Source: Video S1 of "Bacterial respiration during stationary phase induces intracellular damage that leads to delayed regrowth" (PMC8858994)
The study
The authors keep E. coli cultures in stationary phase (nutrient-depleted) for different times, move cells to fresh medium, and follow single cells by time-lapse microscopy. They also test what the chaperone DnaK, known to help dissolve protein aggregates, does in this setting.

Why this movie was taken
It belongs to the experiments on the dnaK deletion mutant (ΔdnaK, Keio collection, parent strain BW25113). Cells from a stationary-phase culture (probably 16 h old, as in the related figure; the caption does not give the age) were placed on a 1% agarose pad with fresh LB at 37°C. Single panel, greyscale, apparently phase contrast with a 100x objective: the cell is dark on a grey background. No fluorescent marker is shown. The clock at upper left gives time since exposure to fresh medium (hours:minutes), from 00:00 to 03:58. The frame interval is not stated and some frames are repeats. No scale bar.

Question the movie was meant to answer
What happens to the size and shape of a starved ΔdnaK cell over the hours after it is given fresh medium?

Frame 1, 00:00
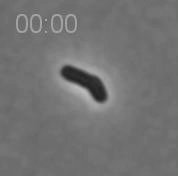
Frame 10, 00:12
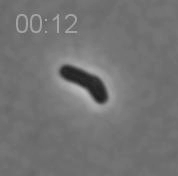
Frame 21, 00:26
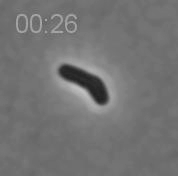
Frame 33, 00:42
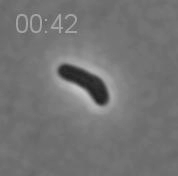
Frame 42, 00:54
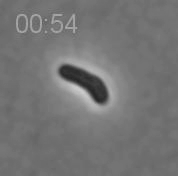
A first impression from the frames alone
Abortive enlargement: the starved cell grows about 11% longer and several percent wider, then stops near 00:40. Seen: after fresh LB the dark body enlarges smoothly in length and width for about 40 minutes, with more of the early gain in the first minutes, and then stops without accelerating. The sharp views from 02:22 to 03:58 return to about the same size, so the gain is probably real and lasting rather than a focus effect. Known: a recovering cell normally accelerates as ribosomes make more ribosomes, and a rod adding side wall holds its width. Inference: the cell may have responded to nutrients by turgor inflation or limited wall insertion and then failed at a later step. This differs from a cell that never responded, and it would separate an early DnaK-independent step from a later block.

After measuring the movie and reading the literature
Starved mutant cell grows briefly, then stalls
One starved E. coli cell lacking the chaperone DnaK became about 12% longer and 5-8% wider in its first 40 minutes in fresh medium and had gained almost nothing more three hours later; the source paper already describes such brief growth in this mutant.

The cause of this enlargement cannot be tested here: there is one cell, one movie, no label, and no wild-type or dead-cell control. The enlargement itself is real.

The movie holds 120 distinct images two minutes apart. In 40 minutes of fresh LB the bent cell lengthens along its midline from 54.0 to 60.5 px and widens from 13.2 to 14.3 px, at three length thresholds and far beyond scatter. Subtracting the whole width gain as if it were an edge artefact leaves 9.9% in length. Background drift is below half a pixel.

Focus is the obvious trap. From about 42 minutes the interior lightens, one pole fades and apparent length falls, until a blurred image at 02:20 is followed by a larger cell. I therefore compared look-alike periods, 0-36 and 190-238 minutes; their appearance measures agree within about 1%, though halo and rim drift slightly in the first. The late cell is still 13.5% longer and 5% wider than at the start. From 32-36 minutes to the end, length gains 1.8%, width loses 1.7% and area gains 0.9%. The cell stalled, but at 30-40 minutes it was still enlarging at 0.0028/min, so a stop 'near 00:40' is only approximate.

The interpretation is partly right. The cell responded and then failed. But its rate, 0.0045/min over 4-36 minutes, is close to what delta-dnaK growers hold for about 40 minutes before accelerating (Fig. 4J), so missing acceleration in that window is not peculiar. Some wild-type cells that do not grow, or grow late, also show a brief initial burst (Fig. 3A-B), so the first-minutes surge is not peculiar either. Widening does not single out turgor, because recovering E. coli in rich media widen before they lengthen (PMC13018629). Limited growth, perhaps with an elastic part, fits best; this is inference. That growers accelerate without DnaK also speaks against a strict DnaK checkpoint.

The authors report the behaviour: 15-20% of delta-dnaK cells show impaired behaviours, including growth for only a short period in fresh LB and cycles of expansion and shrinking, citing this movie. Nothing in the supplement text adds delta-dnaK size traces. What is left as new is small: length and width numbers, a matched-appearance check that the expansion lasts, and a caution that the shrinking phase coincides with a change in appearance. Background texture excludes gross defocus then but not a slight one, so the shrinking remains open.

Verdict: true for 1 of 1 cell, already described by its authors, low novelty.

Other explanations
(1) Purely elastic (turgor) swelling. For: fastest in the first 2-4 min, gain in both axes, slight later narrowing. Some wild-type traces in Fig. 3A-B, including nongrowing and delayed cells, also start with a brief positive rate that falls to zero, so the first-minutes burst is not special to this cell and may be settling or temperature. Against: the rise continues at 0.003-0.006/min to 40 min, longer than passive water entry (established knowledge). As sole cause 0.25.
(2) Focus or display effect. For: halo and rim drift slightly during the rise and appearance changes strongly after 42 min. Against: late matched frames keep the gain and a shared edge shift leaves +9.9% length. For the early gain 0.05.
(3) Tilted cell settling flat. For: right pole fades in mid movie. Against: both poles sharp in frame 1; about 27 degrees would be needed; width also grows. 0.05.
(4) Normal widening on recovery. PMC13018629: width rises about 30 min before length in rich media, so the premise that a recovering rod holds its width fails and widening alone is no evidence for turgor.

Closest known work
Nearest: PMC8858994 (source; opened): same strain and movie, states brief growth and expansion-shrinking cycles; it lacks the length and width numbers and the focus match, which are all that is left as new. PMC13018629 (passages opened): stationary E. coli in rich media widen about 30 min before lengthening; same early widening, but populations that go on to grow, with no dnaK mutant in the passages read. PMC4822139 (passages opened): heterogeneous growth resumption; nothing on abortive enlargement in the passages returned. PMC10090945 and PMC10848772 (abstracts only, not opened): persister resuscitation with partitioning; aggregate-linked lag.

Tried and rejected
Strain of each arm: the kink could not be located stably (concave point wandered 86-89 px, convex landmark switched sites), so no claim on which arm grew. Principal-axis length replaced by midline length because the cell is bent. Background texture as focus test: correlation 0.88-0.98 in most images outside the blur (0.85 at lowest, frame 1 v late) against 0.23 in the blurred image; this excludes a large defocus, not a small one, so mid-movie shrinkage stays open. Threshold 60 dropped after about 45 min because the lightening interior breaks the mask. Smooth deceleration: rejected, since the rate rises again at 16-28 min before falling.

